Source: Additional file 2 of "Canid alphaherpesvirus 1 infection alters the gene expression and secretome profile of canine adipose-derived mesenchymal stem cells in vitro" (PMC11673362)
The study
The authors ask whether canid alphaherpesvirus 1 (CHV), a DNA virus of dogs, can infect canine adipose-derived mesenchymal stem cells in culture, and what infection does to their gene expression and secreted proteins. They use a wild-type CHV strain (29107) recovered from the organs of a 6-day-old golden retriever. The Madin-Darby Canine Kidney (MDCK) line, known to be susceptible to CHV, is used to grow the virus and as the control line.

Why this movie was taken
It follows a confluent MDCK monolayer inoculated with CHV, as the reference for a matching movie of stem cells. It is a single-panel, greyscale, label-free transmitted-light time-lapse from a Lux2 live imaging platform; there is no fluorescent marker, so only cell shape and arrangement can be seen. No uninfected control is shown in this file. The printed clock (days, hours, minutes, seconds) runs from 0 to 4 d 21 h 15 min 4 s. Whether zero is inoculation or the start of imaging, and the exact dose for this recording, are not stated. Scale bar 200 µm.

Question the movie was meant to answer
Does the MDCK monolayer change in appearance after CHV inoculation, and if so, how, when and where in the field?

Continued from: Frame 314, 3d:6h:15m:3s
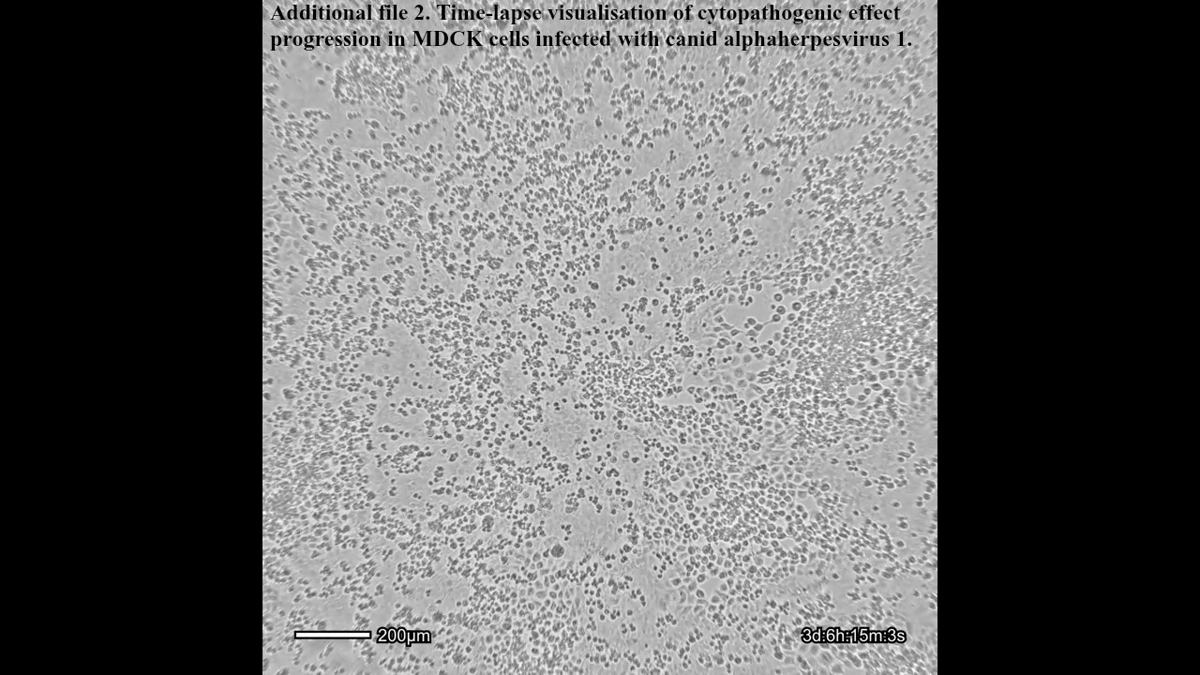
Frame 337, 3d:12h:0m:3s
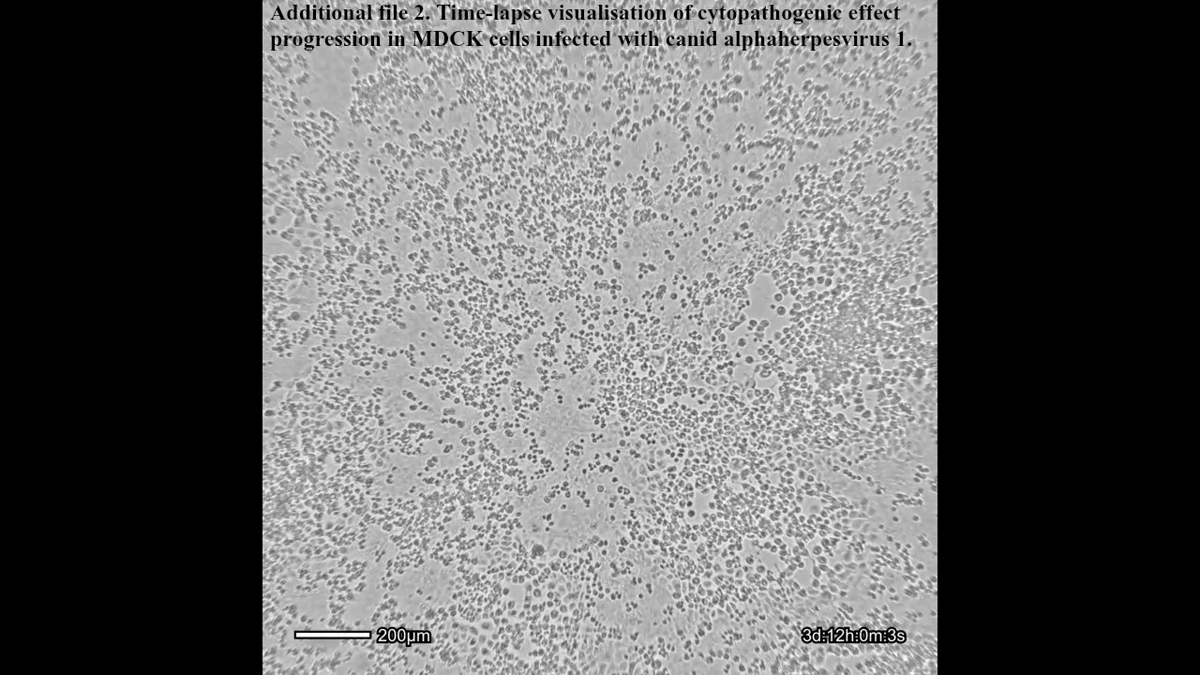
The joined foci are now maturing from swelling to rounding: many of the plump, bright-edged polygonal cells between the central group, the side cluster and the lower cluster have become separate, compact rounded cells. The central group thereby merges with this zone. Because the cells change shape largely in place, progression of infection explains this better than gathering alone, with loss of cytoskeletal tension and junctions a likely cause. Some polygonal cells remain between the rounded ones.

The opening beside the side cluster persists for nearly six hours, unlike the early holes, which vanished within 2.5 hours. It narrows to about 85 µm but stays about 130 µm long, so its edges are being pulled and reshaped without closing. Smaller smooth gaps appear below it and in the lower cluster, suggesting that neighbours no longer reseal losses well.

Elsewhere, where rounding came earlier, cells only shift and regroup slightly. Most stay in view, so release still lags behind rounding.

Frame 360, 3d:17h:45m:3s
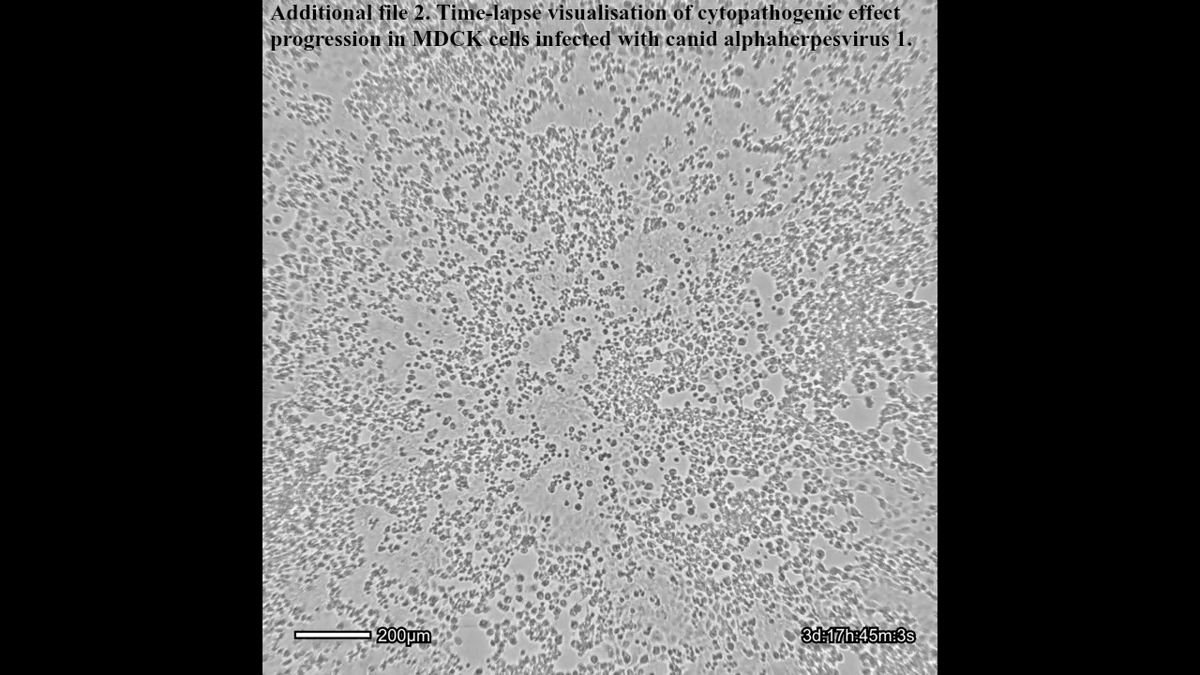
The epithelium has moved from rounding to tearing: within the joined foci, the clusters are pulling apart into strands of rounded cells around sharply bordered openings. The largest new one starts as a narrow gap at the lower margin of the side cluster by about 3 d 13 h and widens to roughly 100 µm or more. Others appear in the central group and near the lower edge, where polygonal cells have also rounded. Rounded cells line many of the openings, so residual contraction probably draws clumps together faster than weakened adhesions and few flat neighbours can hold or reseal the sheet. Actual release into the medium could contribute, but cannot be separated from retraction here. The older opening still persists, reinforcing that repair is failing.

Along the opposite side of the field, plump cells gradually become visible in smooth ground between older rounded ones. Flat survivors were therefore probably still covering it, and a later round of CHV infection may now be recruiting them, though contraction could also thicken them.

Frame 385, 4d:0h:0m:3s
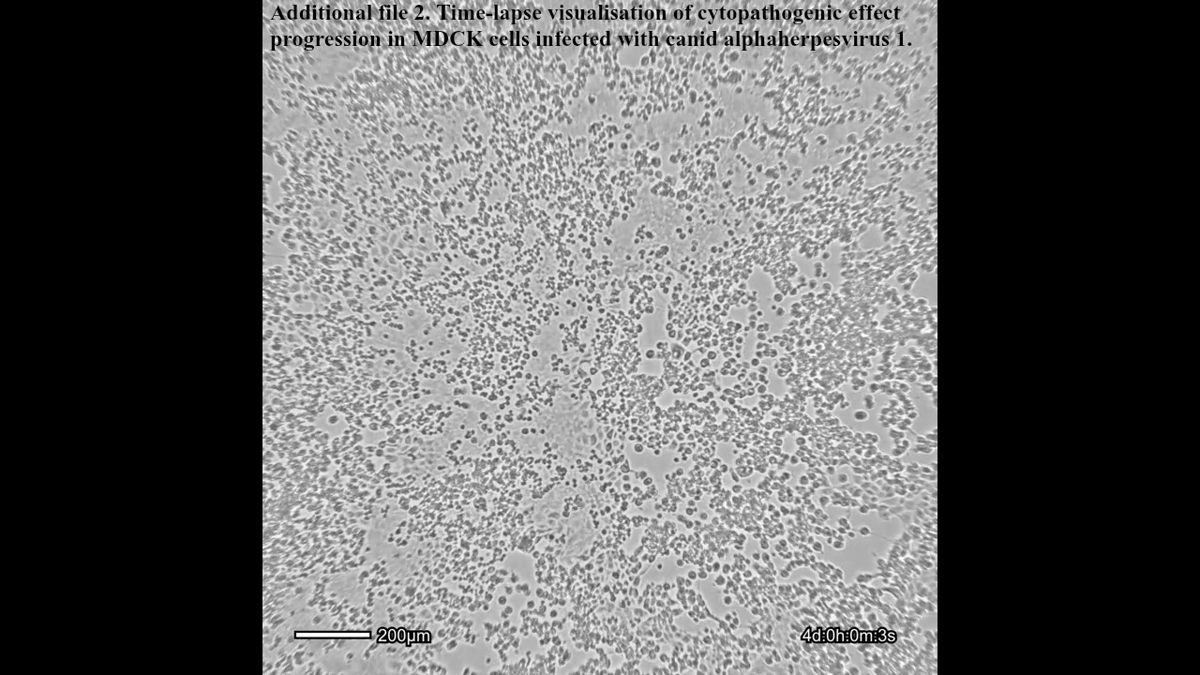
The joined foci are now tearing faster than they can repair. In the central group, a gap only a few cells wide lengthens after about 3 d 22 h into a slot roughly 200 µm long, with another opening over 100 µm across below it. Near the lower side edge, a gap had already widened by 3 d 20 h and now spans nearly 200 µm, while new ones open along the upper margin of the side cluster. Strands of rounded cells border these gaps, so contraction against failing adhesions still fits best. Rounded cells crowd the rims without obvious large-scale loss, though some release is likely.

The openings are uniformly blank with sharp rims, so they are probably bare dish. The central smooth patches differ: they keep a fine texture, and from about 3 d 21 h plump polygonal cells emerge beside them and across the opposite side. This supports flat survivors still covering that ground and being recruited late, probably by CHV spreading from rounded neighbours, although contraction could also thicken them.

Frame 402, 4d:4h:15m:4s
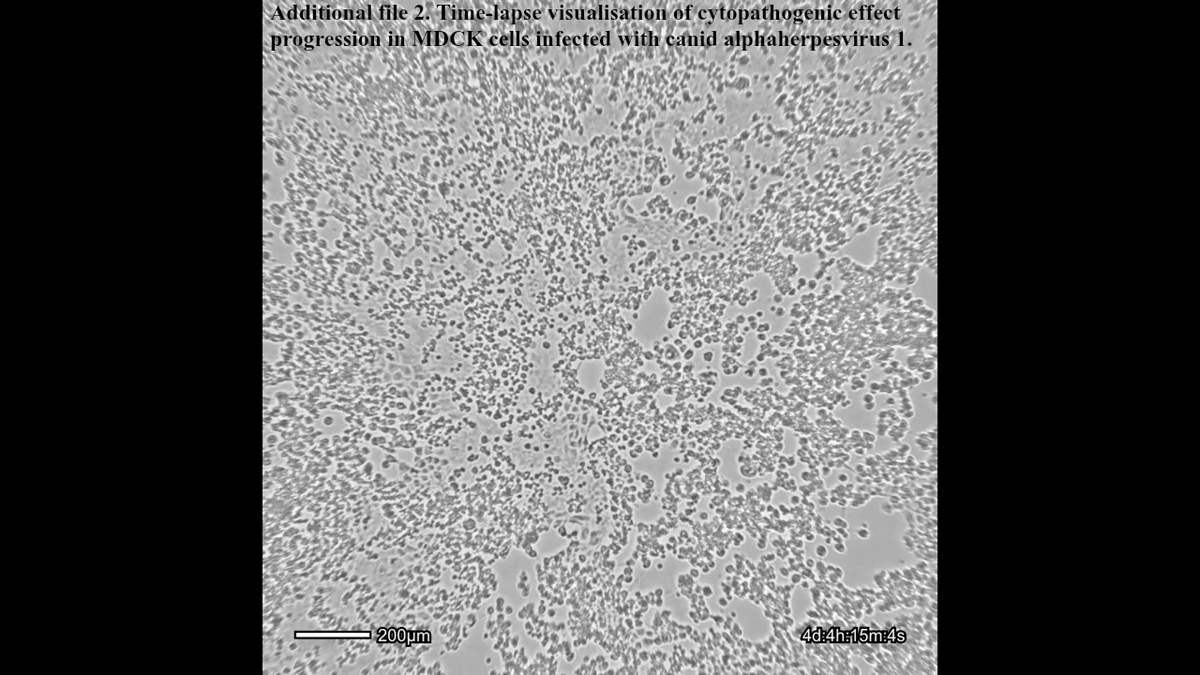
The tear front is moving out of the joined foci into ground that flat survivors had covered. A hole opens at the inner edge of the central group from about 4 d 1 h, briefly crossed by stretched cells that give way, and becomes a clean gap about 75 µm across. Around 4 d 3 h, a larger sharp-edged opening appears beside the upper central smooth patch, where elongated cells now line the remaining textured sheet. This supports flat cells having covered that ground and now retracting. Lower down, survivors turn plump or spindle-shaped around a small new gap, probably through late infection, tension or both.

The lower side opening grows to roughly 240 µm, and gaps near the lower edge enlarge. The central slot instead shortens to about 140 µm as it broadens, because clumps fill its lower end; this looks like contraction reshaping the network, since nothing shows a flat sheet resealing it. Across the opposite side, rounded cells mostly hold their places, so mass release is still not visible.

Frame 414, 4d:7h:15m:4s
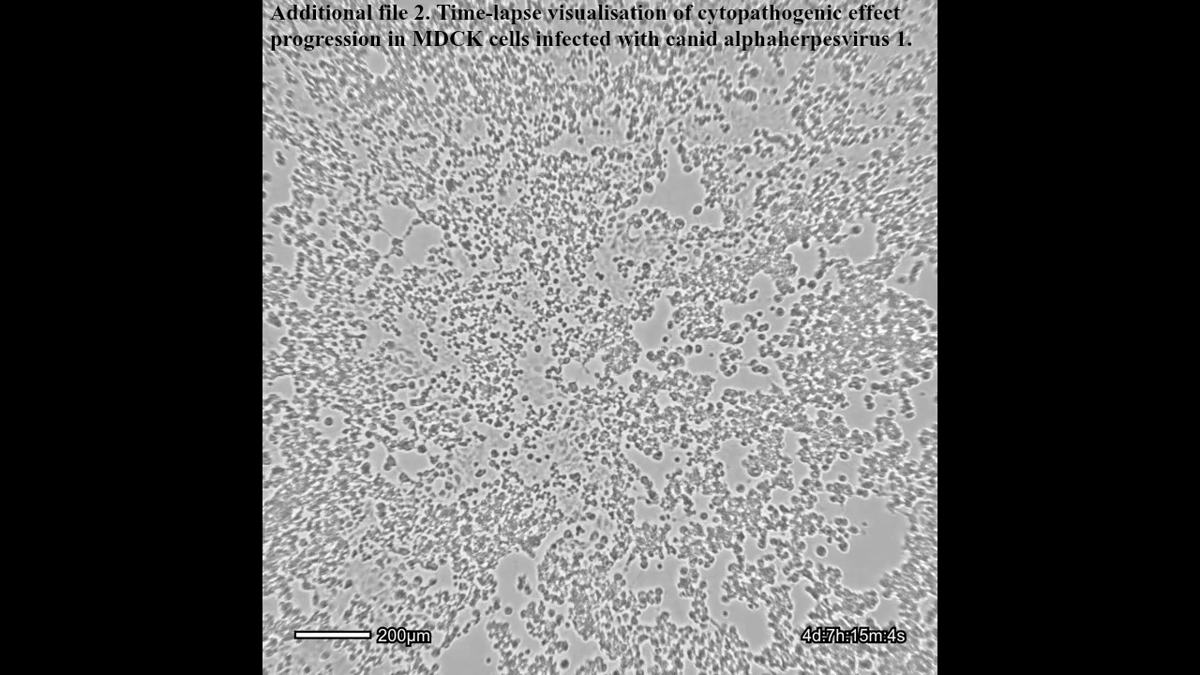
Tearing now reaches the opposite side of the epithelium, where rounding came early but cells had mostly held their places. Within about half an hour, by 4 d 4 h 45 min, sharp-edged openings widen in smooth ground among those rounded cells. The upper ones become paired holes spanning roughly 150 µm, divided by a strand that thins to a few beaded cells, while another near the lower flank reaches about 100 µm. The rounded cells there were therefore probably tethered to thin flat survivors, which are now retracting or dying and dragging their passengers aside; late CHV infection of those survivors is a likely cause.

The opening beside the upper central patch also widens to about 200 µm. Yet the smaller gap in the central group shrinks and becomes irregular as clumps move in, and the tiny gap below it disappears. Local contraction can thus fill holes as well as open them, so hole size alone is a poor measure of cell loss. Most rounded cells still remain in view.

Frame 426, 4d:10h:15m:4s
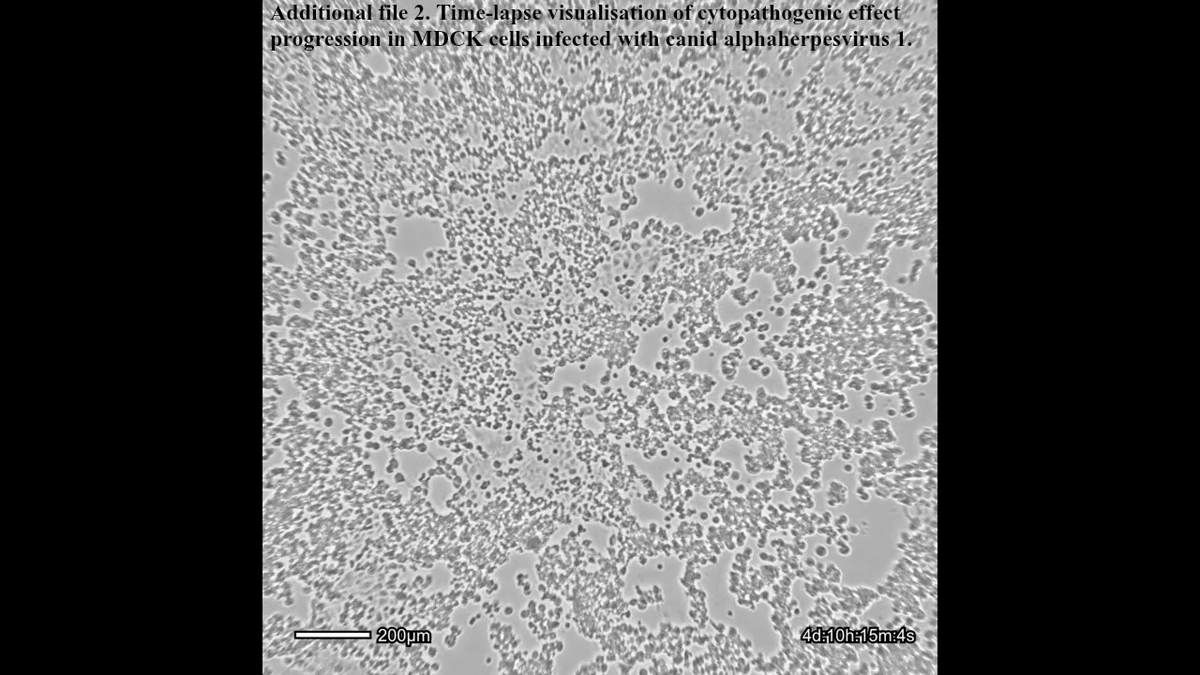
The remaining tethers are giving way, and the epithelium is reorganising into clumps and strands around larger bare areas. On the early-rounding side, the beaded strand between the paired holes loses its lower attachment by 4 d 7 h 45 min, swings to the upper rim and shortens, leaving one opening about 150 µm across by 9 h 45 min. That recoil suggests it was under tension. Nearer the lower flank, a loop of cells now rings a new gap.

The small central gap that I saw filling with clumps reopens from about 8 h 15 min and reaches roughly 150 µm, so that filling was temporary rearrangement, not repair. The upper central opening spreads sideways to about 280 µm while its upper end fills with cells, again showing contraction redistributing them.

Plump and spindle-shaped cells become clearer in the surviving upper patches, consistent with late infection, retraction or both. Most rounded cells remain in view, though some release could go unnoticed.

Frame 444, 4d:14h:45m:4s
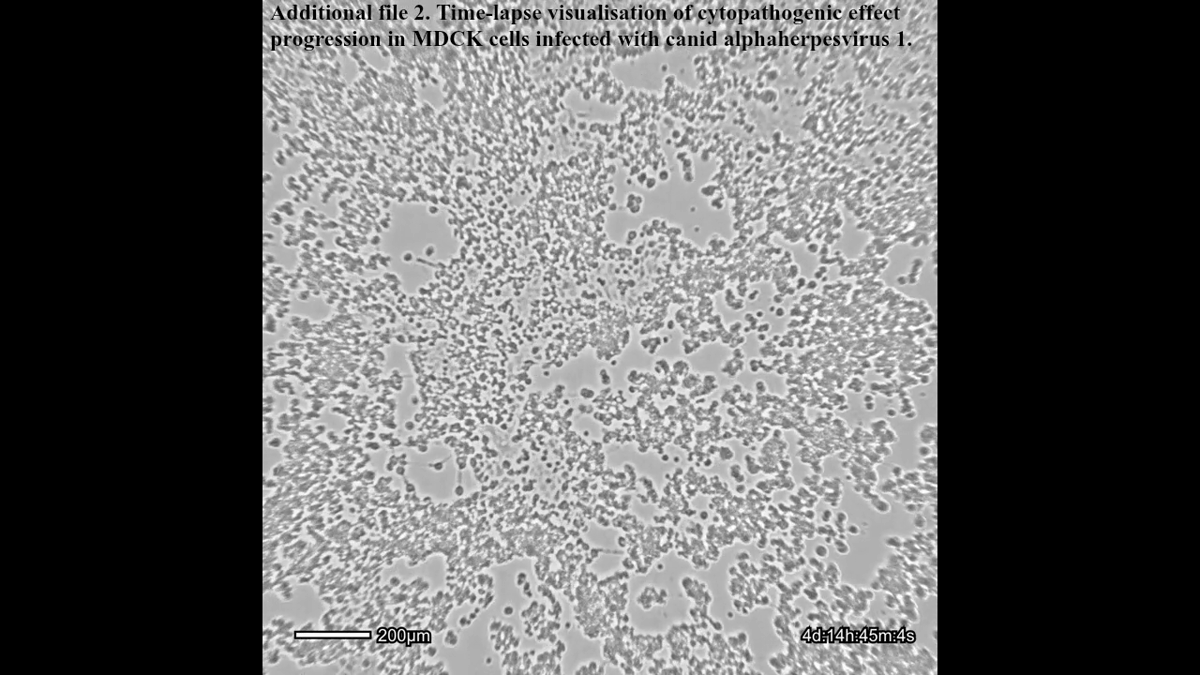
The last flat survivors are giving way, and openings join as the strands between them fail. In the surviving patch nearest the upper edge, plump cells withdraw and a clean gap appears by 4 d 11 h 45 min, widening to about 150 µm; another, roughly 200 µm long, opens just above it. The neighbouring upper central opening deepens and spans about 320 µm, with small clumps stranded inside. In the centre, the strand separating two gaps thins and breaks late.

On the early-rounding side, the loop I described collapses, merging two gaps, and a narrow slot nearly 200 µm long opens late above it. Rounded cells there trail thin, straight threads, probably retraction fibres, which directly supports my idea that many remained tethered. Virus-induced projections, known from pseudorabies virus, could look similar.

Some gaps inside the older joined foci shrink as clumps shift into them, so contraction still redistributes cells. Most remain in view; any release is modest.

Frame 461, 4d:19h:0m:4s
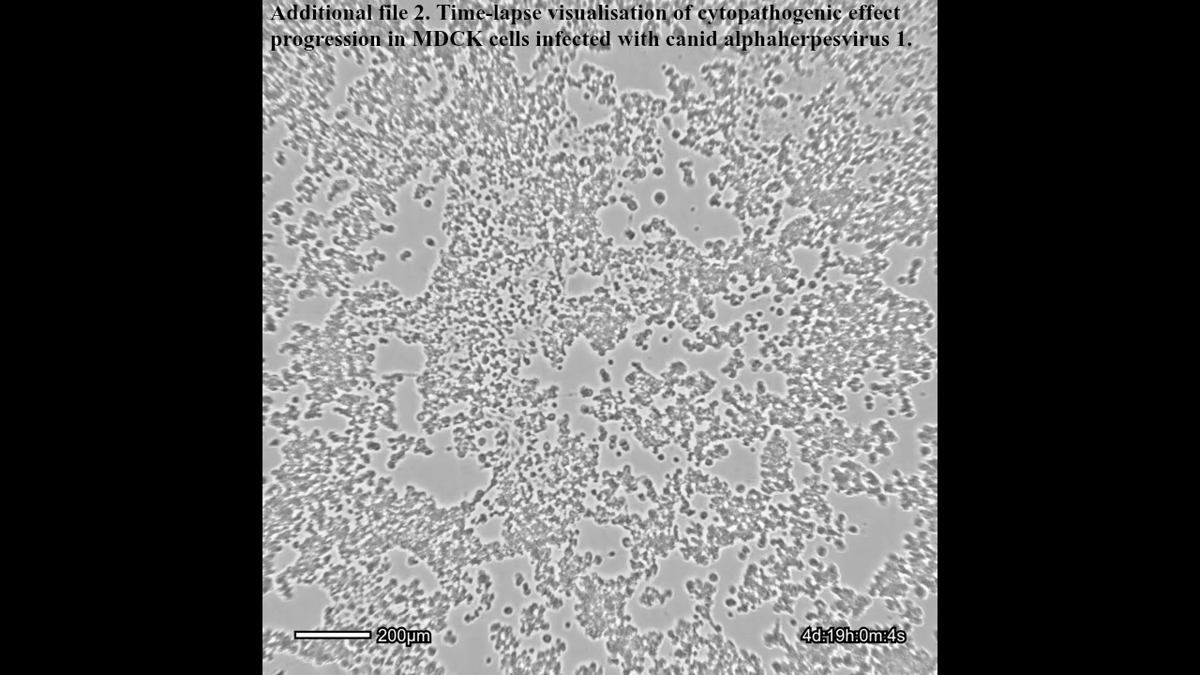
The sheet's remaining anchors keep failing, mostly by slow retraction with a few abrupt releases. On the early-rounding side, the upper opening extends mainly upward to nearly 300 µm as its tethered rim cell and thread disappear by about 4 d 17 h. Two isolated cells stay almost still inside it, so they probably remain attached to the dish. Near the lower flank, cells once suspended on threads are drawn away or lost as that gap widens to about 250 µm, leaving stretched cells along one rim. This strengthens the tether interpretation.

In the centre, flat and spindle-shaped cells still bridge textured ground until 18 h 15 min; a sharp hole roughly 90 µm wide then opens within 45 minutes, with elongated cells beside it. Tension probably outpulled weakened adhesion, with late CHV infection a likely cause. My phrase "last flat survivors" was premature: textured ground remains near the upper edge. Most rounded cells persist in clumps, so mass release is still not evident.

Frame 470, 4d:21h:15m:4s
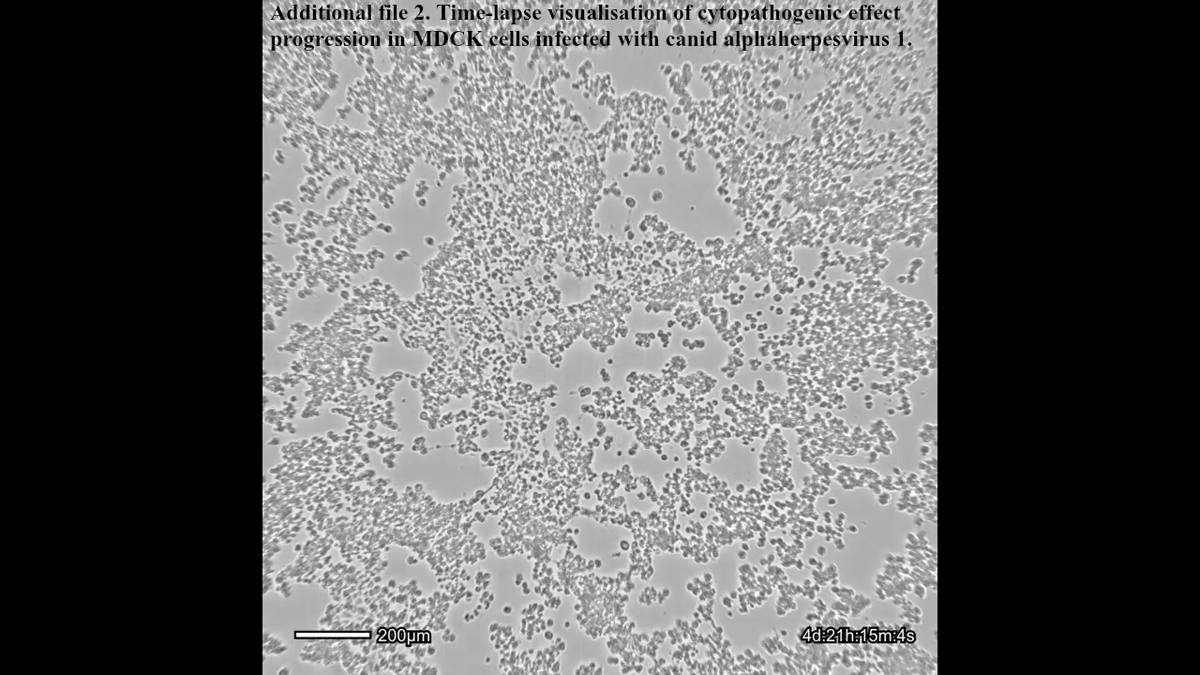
The sheet's remains keep contracting to the end, turning torn tissue into compact bands, islands and bare ground. Beside the upper central opening, loosely packed cells draw into a dense diagonal band by about 4 d 20 h. Below it, a strand breaks into separate clumps, joining the spaces on either side. The opening broadens at its upper end as its stranded clump reaches the rim. The hole that opened abruptly in the centre shifts with its neighbours but does not reseal.

Near the lower flank, a few cells remain strung on a fine thread after the clump around them withdraws, and the two isolated cells in the opening above stay put. Both support uneven loss of adhesion. Sharper focus resolves spindle-shaped cells on textured ground, so some remain attached.

Overall, scattered rounding became clusters, merging foci and then retraction, consistent with CHV spread and cytopathic effect. Without an uninfected control, crowding and culture ageing cannot be excluded; mass release never became evident.

